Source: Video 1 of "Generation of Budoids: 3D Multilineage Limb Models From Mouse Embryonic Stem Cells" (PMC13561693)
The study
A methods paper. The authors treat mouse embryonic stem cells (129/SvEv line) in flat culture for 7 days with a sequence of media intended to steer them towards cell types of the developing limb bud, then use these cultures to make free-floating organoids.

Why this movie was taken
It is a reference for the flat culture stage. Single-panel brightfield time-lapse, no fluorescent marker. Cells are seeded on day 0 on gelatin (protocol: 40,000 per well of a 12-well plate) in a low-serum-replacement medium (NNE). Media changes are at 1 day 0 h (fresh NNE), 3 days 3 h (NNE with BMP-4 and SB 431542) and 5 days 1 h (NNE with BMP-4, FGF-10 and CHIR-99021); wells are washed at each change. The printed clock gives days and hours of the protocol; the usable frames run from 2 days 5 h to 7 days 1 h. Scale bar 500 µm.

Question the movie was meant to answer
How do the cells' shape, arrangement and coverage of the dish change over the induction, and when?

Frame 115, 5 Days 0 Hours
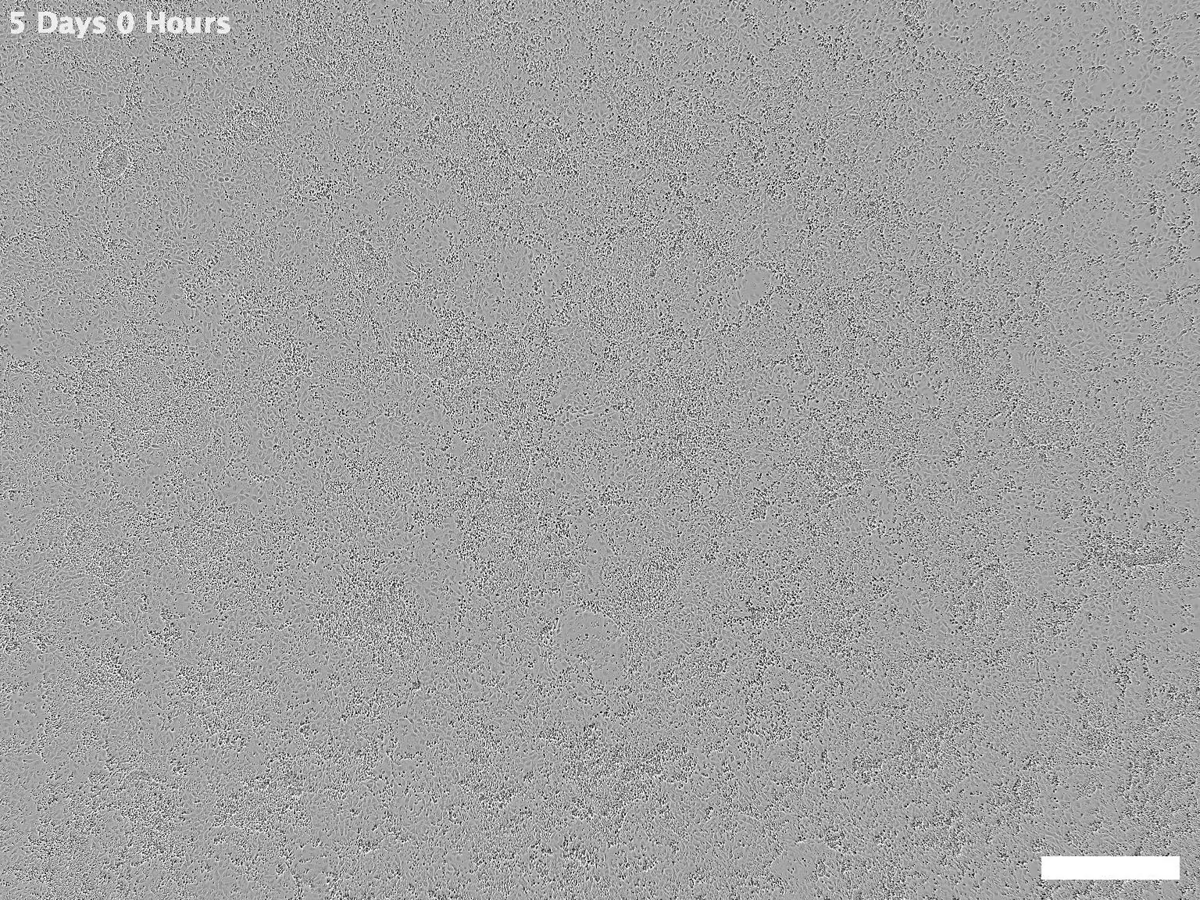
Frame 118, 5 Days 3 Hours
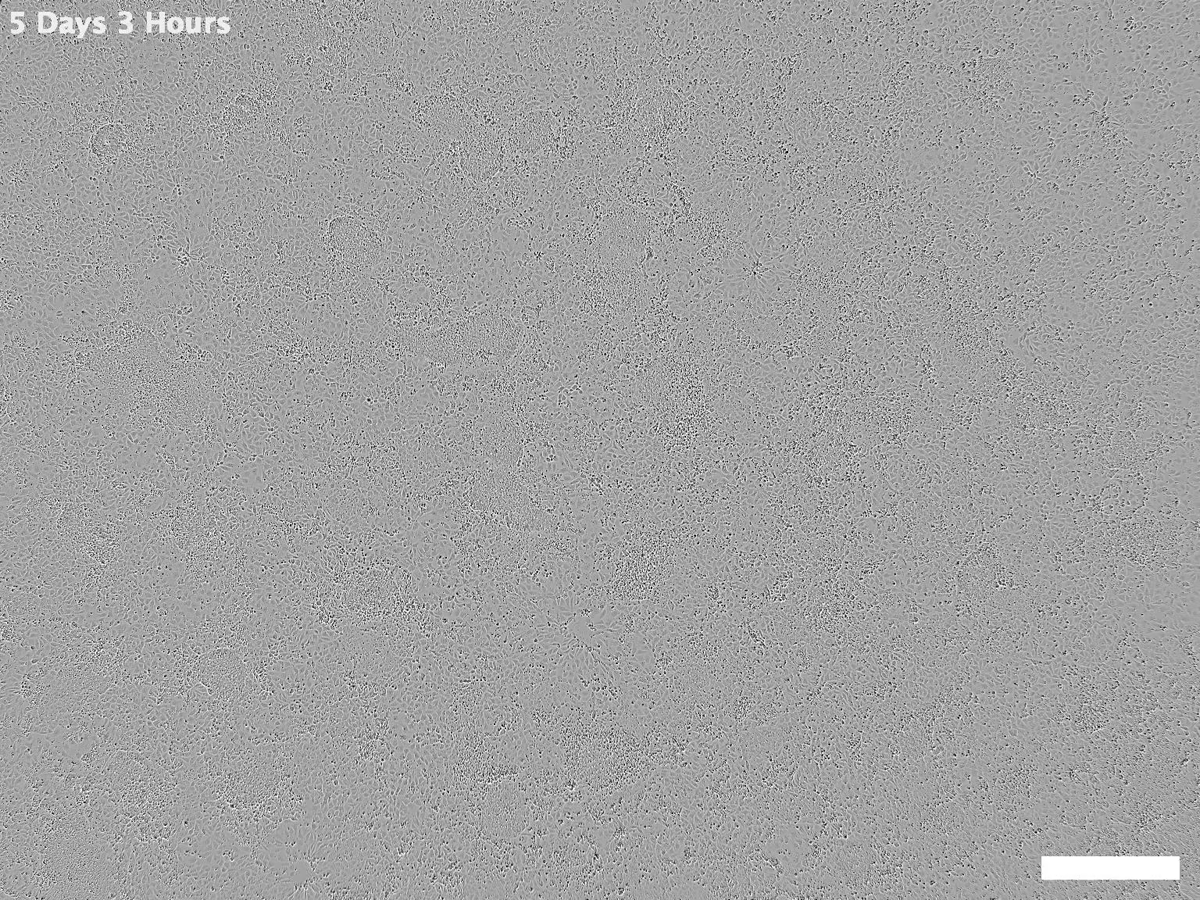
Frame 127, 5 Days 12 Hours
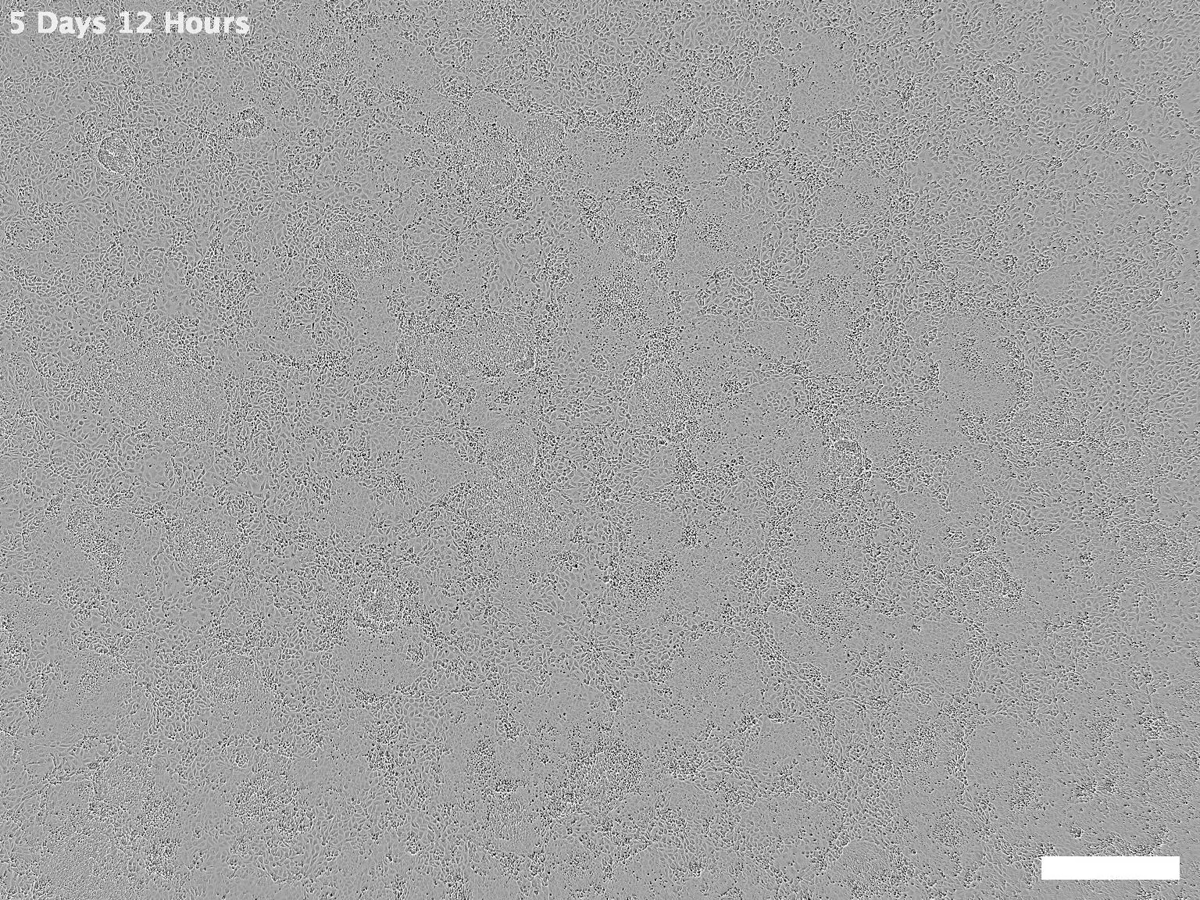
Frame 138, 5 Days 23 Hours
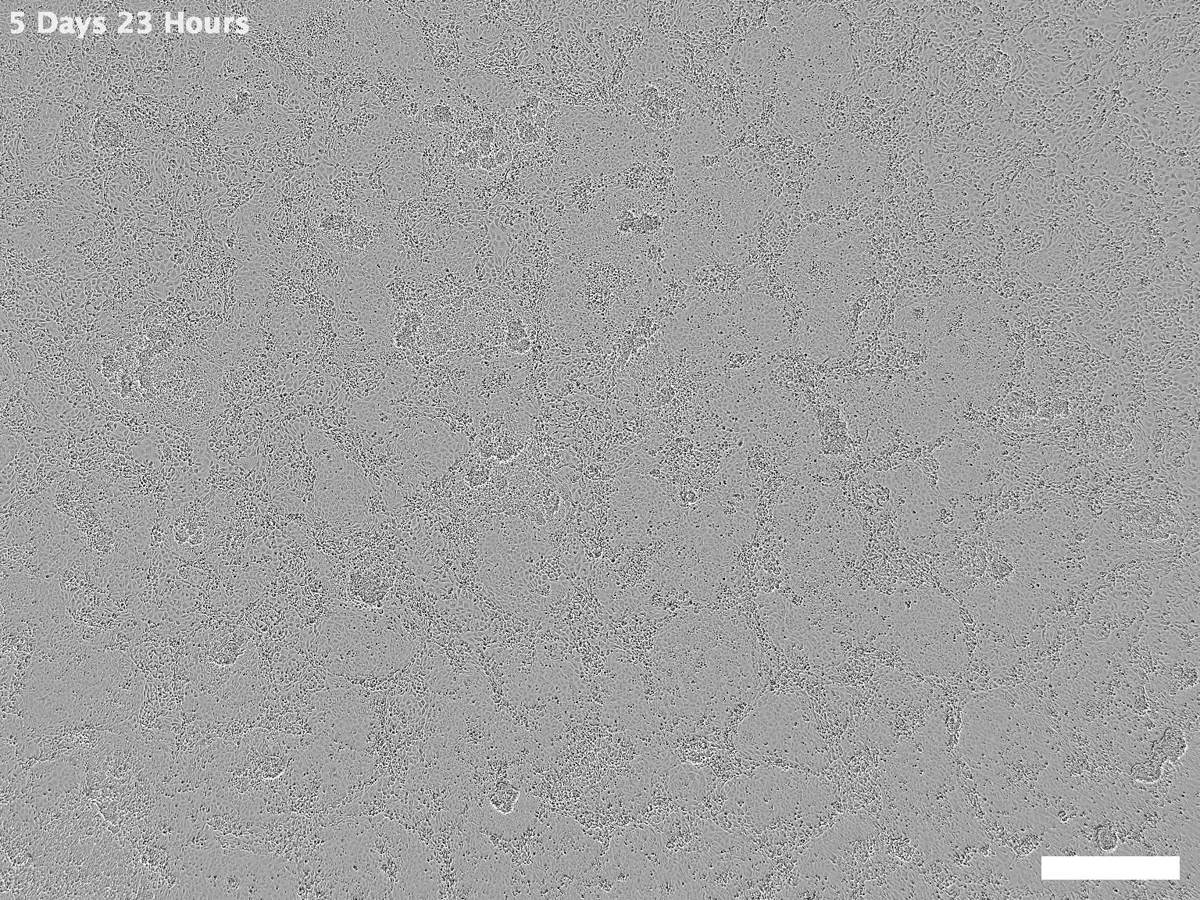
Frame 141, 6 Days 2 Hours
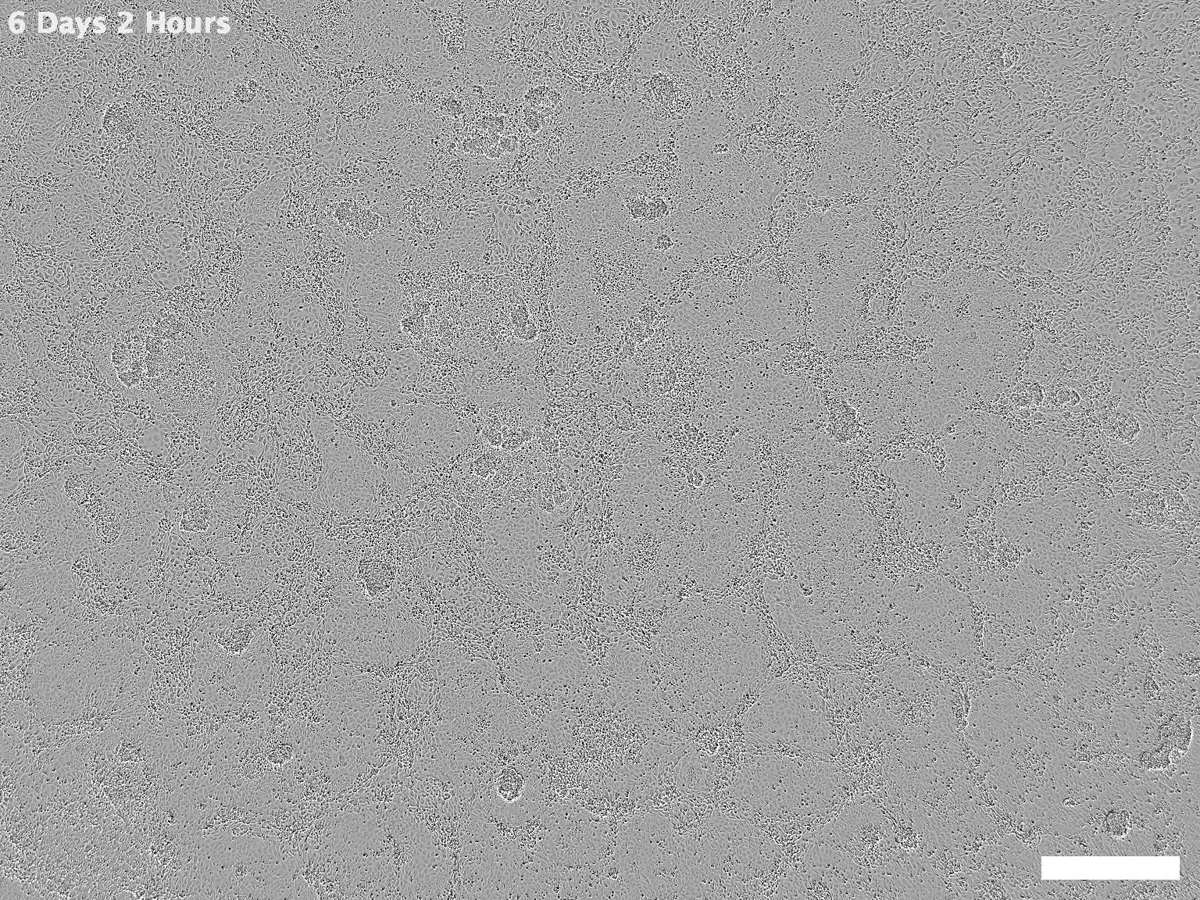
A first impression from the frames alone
Mound sites appear marked in the sheet before FGF-10/CHIR-99021 arrives. Seen in frames: a faint ring in the upper left is present by about 4 days 16 h. It stays at nearly the same place through the day 5 wash and becomes one of the compact mounds that last to 7 days 1 h. In the close-up, a crowded patch at the top right (from about 4 days 10-13 h) and a ringed area right of centre (by 5 days 0 h) also lie where mounds later condense. Inference: the mounds may be seeded by local density, early lineage differences or lifted areas made in the BMP-4/SB 431542 phase, so that FGF-10/CHIR-99021 condenses existing foci and does not create them. My notes credited mound formation mainly to the last medium. Known: domes at day 7 of this induction have a mesoderm-like core (PMC12662206), so early foci would be candidate precursors. Continuity is judged from sampled frames, and the field shifts slightly at washes.

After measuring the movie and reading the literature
Mounds often form where crowded patches already existed
In one filmed field of a mouse stem-cell sheet being steered towards limb tissue, 21 of 28 compact mounds seen on day 6 lay on unusually crowded-looking patches visible within an hour of the last growth-factor change on day 5, and 16 of 28 did so before it.

Cause, lineage, cell identity and repetition are untested: the movie has no arm without the last medium, no markers, and only one well. What can be tested is position.

The first reader proposed that mounds of days 6-7 are marked in the sheet before the last medium (BMP-4, FGF-10, CHIR-99021) at 5 d 1 h. After registering the hourly frames, two of the three named sites hold up. The upper-left ring is part of a dense small-celled island at 3 d 21 h, a narrow island among large flat cells at 4 d 3-10 h, clearly edged by 4 d 18 h to 5 d, and a mound by about 6 d. The right-of-centre site is similar. The top-right patch could not be assigned.

I marked 28 mounds at 6 d 6 h and scored fine, crowded texture beneath them. In the first frame after the wash, at most 1 h into the new medium, 21/28 lie in the top fifth of the field (z=7.2); before the wash 16/28 do (z=3.9). Just after the day 3 wash there is no relation. Run forward, 13 of the 25 strongest patches have a mound within about 110 um, where chance gives 10%. Cord points avoid them: 2/25. The result survives masking of debris.

Several measurements weaken it. Seven mounds lack a strong patch, including the named ring by score (67th percentile), and 12 patches lack a mound. The list was not made blind; an automatic list gives z=3.6 after and 1.8 before the wash. The right half alone is not significant before the wash, flat areas also score above chance then, and a whole-map fine-texture correlation is near zero at 113-115. Mid-scale energy fails after the wash. Sites, not cells, were followed.

So, in this field, mound positions are biased before FGF-10/CHIR-99021, and visible compaction follows it in time. That the medium only condenses existing foci is inference. The patches could be early mesoderm, residual stem or neural colonies, or crowded epithelium.

The source text calls day 5 epithelial-like and says the last medium introduces heterogeneity; its graphical abstract shows a uniform day 5 sheet; the Fig. 1 image was unavailable. Video 2 starts with floating cells. The nearest paper, PMC12662206, characterises day 7 domes and day 5 heterogeneity without following positions in the passages read. Prepatterned condensation and density-dependent stratification are known elsewhere. What is left as new is the positional link in this culture: a new case of a known kind.

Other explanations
1. Chance or broad density gradient. Against: detrended map, null keeps mound spacing, p<0.001. About 3%.

2. Debris or optics. Against: the match is strongest just after the wash and survives masking; debris-free fraction has no relation to mounds. For: the pre-wash fine ratio is also raised at flat areas. About 5% for the main result.

3. Selection bias: I had seen frames 113 and 118 before marking mounds. For: the automatic list is weaker (z=3.6 against 7.2 at 116; 1.8 against 3.9 before the wash). Against: it is still significant, and cords chosen the same way go in the opposite direction. Likely inflates the size; about 5-8% that it makes the effect.

4. Patches are residual ESC-like or neural colonies. For: compact sharp-edged islands; PMC12662206 reports neuroectodermal cells by day 3 and some Nanog+ cells in budoids. Not testable here. About 30% as identity.

5. Patches are early mesoderm or EMT cells, future dome cores. For: dome cores have smaller nuclei and some day 5 cells an EMT signature. Not testable here. About 30%.

6. Dense epithelium that stratifies by crowding. For: known in MDCK. Not testable here. About 35%.

7. Fluid-filled lifted blisters. For: the bright ring at the upper-left site. Against: most galleried patches are granular without a bright ring. Low.

8. Sites set by the day 3 cords. Weak: cell coverage at mound sites at frames 70-88 has z 1.8-2.9, mean percentile about 0.6; fine texture at 70-80 shows nothing. Partial at most.

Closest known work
Nearest: PMC12662206 (opened), the parent study. Same: protocol, day 7 domes (TP63+ outer layer, Prrx1-enhancer+ or LEF1+ core), heterogeneity at day 5 by scRNA-seq with an EMT signature. Different: no positions followed through time in the passages read; its supplementary figures were not seen. Left as new: the positional link between day 4-5 patches and later mounds, 21/28 at frame 116 and 16/28 before the wash, in one field.

PMC13768340 (opened): MDCK sheets stratify from dispersed origins and depend on planar density; no differentiation.

PMC5507405 (opened): hair follicle condensates normally follow an epidermal prepattern involving FGF, WNT and BMP; different tissue.

PMC10906920 (opened): culture density biases human surface versus amniotic ectoderm; no mounds.

PMC6707191 (opened): limb bud-like tissue in 3D ESC aggregates; no flat sheet.

PMC10690596 (abstract only): fluid-filled epithelial domes. PMC12843511 (abstract only): early images predict retinal organoid outcome.

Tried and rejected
A check: with a first list of 27 mounds from frame 160, local-maximum density and dark-pixel density did not predict mounds; the fine ratio did (z=2.9 at 111-115, 7.0 at 116-120), though the pre-wash median percentile was only 0.58. The pre-wash 'peaks' map was spoiled by padding and overlay.

A check: whole-map correlation with an automatic late-texture map. Fine ratio: near zero at 113-115, r=0.12 and z=3.5 at 116, peak offset (-16,-13) px. Texture energy: z about 4-5.5 from frame 102 to 117. The late map also captures cords and other coarse structure, so it is blunt.

A check: origin in the day 3 cords, only weak.

A check: automated ring radius fit (mostly 16-20 px at 113-134, but jumping to 11-12 at 118-124), unstable and not relied on.

A check: debris-masked mid-scale energy does not separate mounds after the wash.

A check: window tracking supports site persistence only.

